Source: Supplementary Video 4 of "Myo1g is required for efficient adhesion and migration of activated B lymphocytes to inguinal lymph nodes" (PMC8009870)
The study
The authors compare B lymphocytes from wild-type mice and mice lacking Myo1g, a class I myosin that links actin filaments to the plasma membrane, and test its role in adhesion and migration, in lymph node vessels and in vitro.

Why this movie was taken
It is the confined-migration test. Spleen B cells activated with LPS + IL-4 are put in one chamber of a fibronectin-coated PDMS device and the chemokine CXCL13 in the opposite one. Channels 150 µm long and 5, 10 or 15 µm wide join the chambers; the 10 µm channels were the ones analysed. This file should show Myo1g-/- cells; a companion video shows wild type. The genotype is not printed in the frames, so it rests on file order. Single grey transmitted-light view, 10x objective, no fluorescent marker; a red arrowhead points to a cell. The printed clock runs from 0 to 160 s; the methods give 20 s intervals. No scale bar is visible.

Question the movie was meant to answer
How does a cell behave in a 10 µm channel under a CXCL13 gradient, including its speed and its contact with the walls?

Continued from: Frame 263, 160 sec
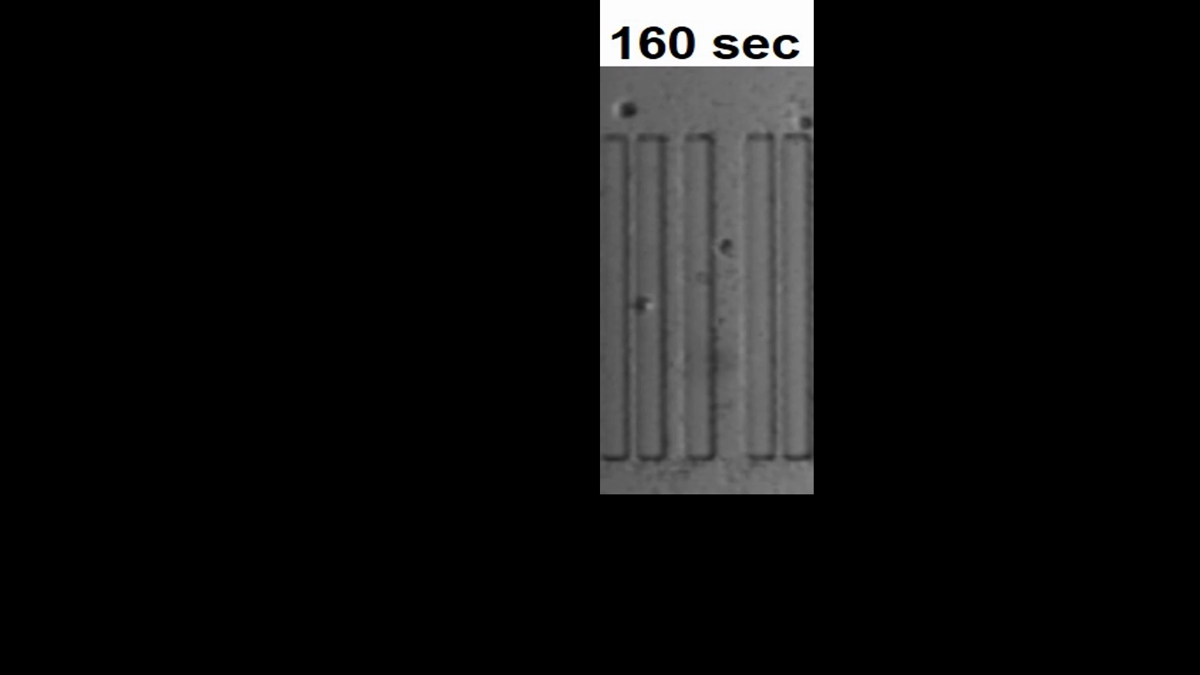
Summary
Activated B cells in this device sit on fibronectin and can sense CXCL13 through CXCR5. In lymphocytes generally, this signalling polarises actin and myosin II and activates integrins; Myo1g links the actin cortex to the membrane. By file order, these cells lack Myo1g.

The arrowed cell stayed at the mouth of its roughly 10 µm channel from 0 to 20 s and was inside by 40 s. It then crossed toward the presumed CXCL13 side, covering about 22, 32, 29, 32 and 27 µm in successive 20 s intervals. It stayed rounded, about 8 µm across and nearly filling the slot, with no lamellipodium or uropod resolved. By 140 s it had left and turned along the end of the dividing wall. At 160 s it was no longer there, and two cells lay in the far chamber, either of which, or neither, could be it.

One cell in the neighbouring wide channel held its place and outline throughout. A second still body overlaps a pillar beside the narrow channel and may not be a cell in that slot. The travel fits low-grip cortical sliding or passive carriage by fluid.

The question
The movie answers this partly. Between 20 and 120 s the arrowed cell averaged about 1.4 µm/s (86 µm/min), taking the channel as 150 µm long, without pausing or reversing at this sampling. The 40 and 100 s frames show a rounded cell close to or touching both walls; actual contact, adhesion and force are not resolved.

In the companion movie, wild type by file order, the arrowed cell averaged about 0.7 µm/s (43 µm/min) from 0 to 140 s. It flattened across its slot between 60 and 140 s, apparently bearing on both walls, then rounded and stopped by 180 s. So this presumed Myo1g-/- cell travelled about twice as fast with less evident wall engagement. That would fit weaker adhesion or wall drag, but it compares one cell with one cell. It also contrasts with slower migration reported for Myo1g-deficient B cells elsewhere [PMC8741282].

Its direction matches the presumed gradient, but chemotaxis is not shown, because the gradient is invisible and flow is uncontrolled. The turn at 140 s adds no support for chemotaxis, and the 160 s frame cannot give an exit speed.

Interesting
First, the cell moved about ten times faster than naive B cells in lymph node follicles, which average about 8 µm/min [PMC9627044], at an even pace and without elongating. This could mean low-friction movement driven by cortical flow, or carriage by fluid. In the wild-type movie, successive rounded cells in the wide channel all advanced about 24 µm per 20 s, even while the arrowed cell beside them stood still; such shared speed makes flow a serious possibility. I am confident of the speeds, given the channel length, but not of their cause. Tracer beads, actin or myosin II inhibitors, and LifeAct imaging would help.

Second, the wide-channel cell in this movie stayed put for 160 s. It may be firmly adherent, lodged or dead. I am confident it did not travel and unsure why. Viability dye, integrin blockade and interference reflection imaging of contacts would test this.

Third, the cell waited at the entrance for at least 20 s before entering fast. It might be polarising or adjusting its shape to fit, or flow may have freed it. With one cell, this is a guess. Faster imaging of nucleus and actin, with beads, across many entries would tell.

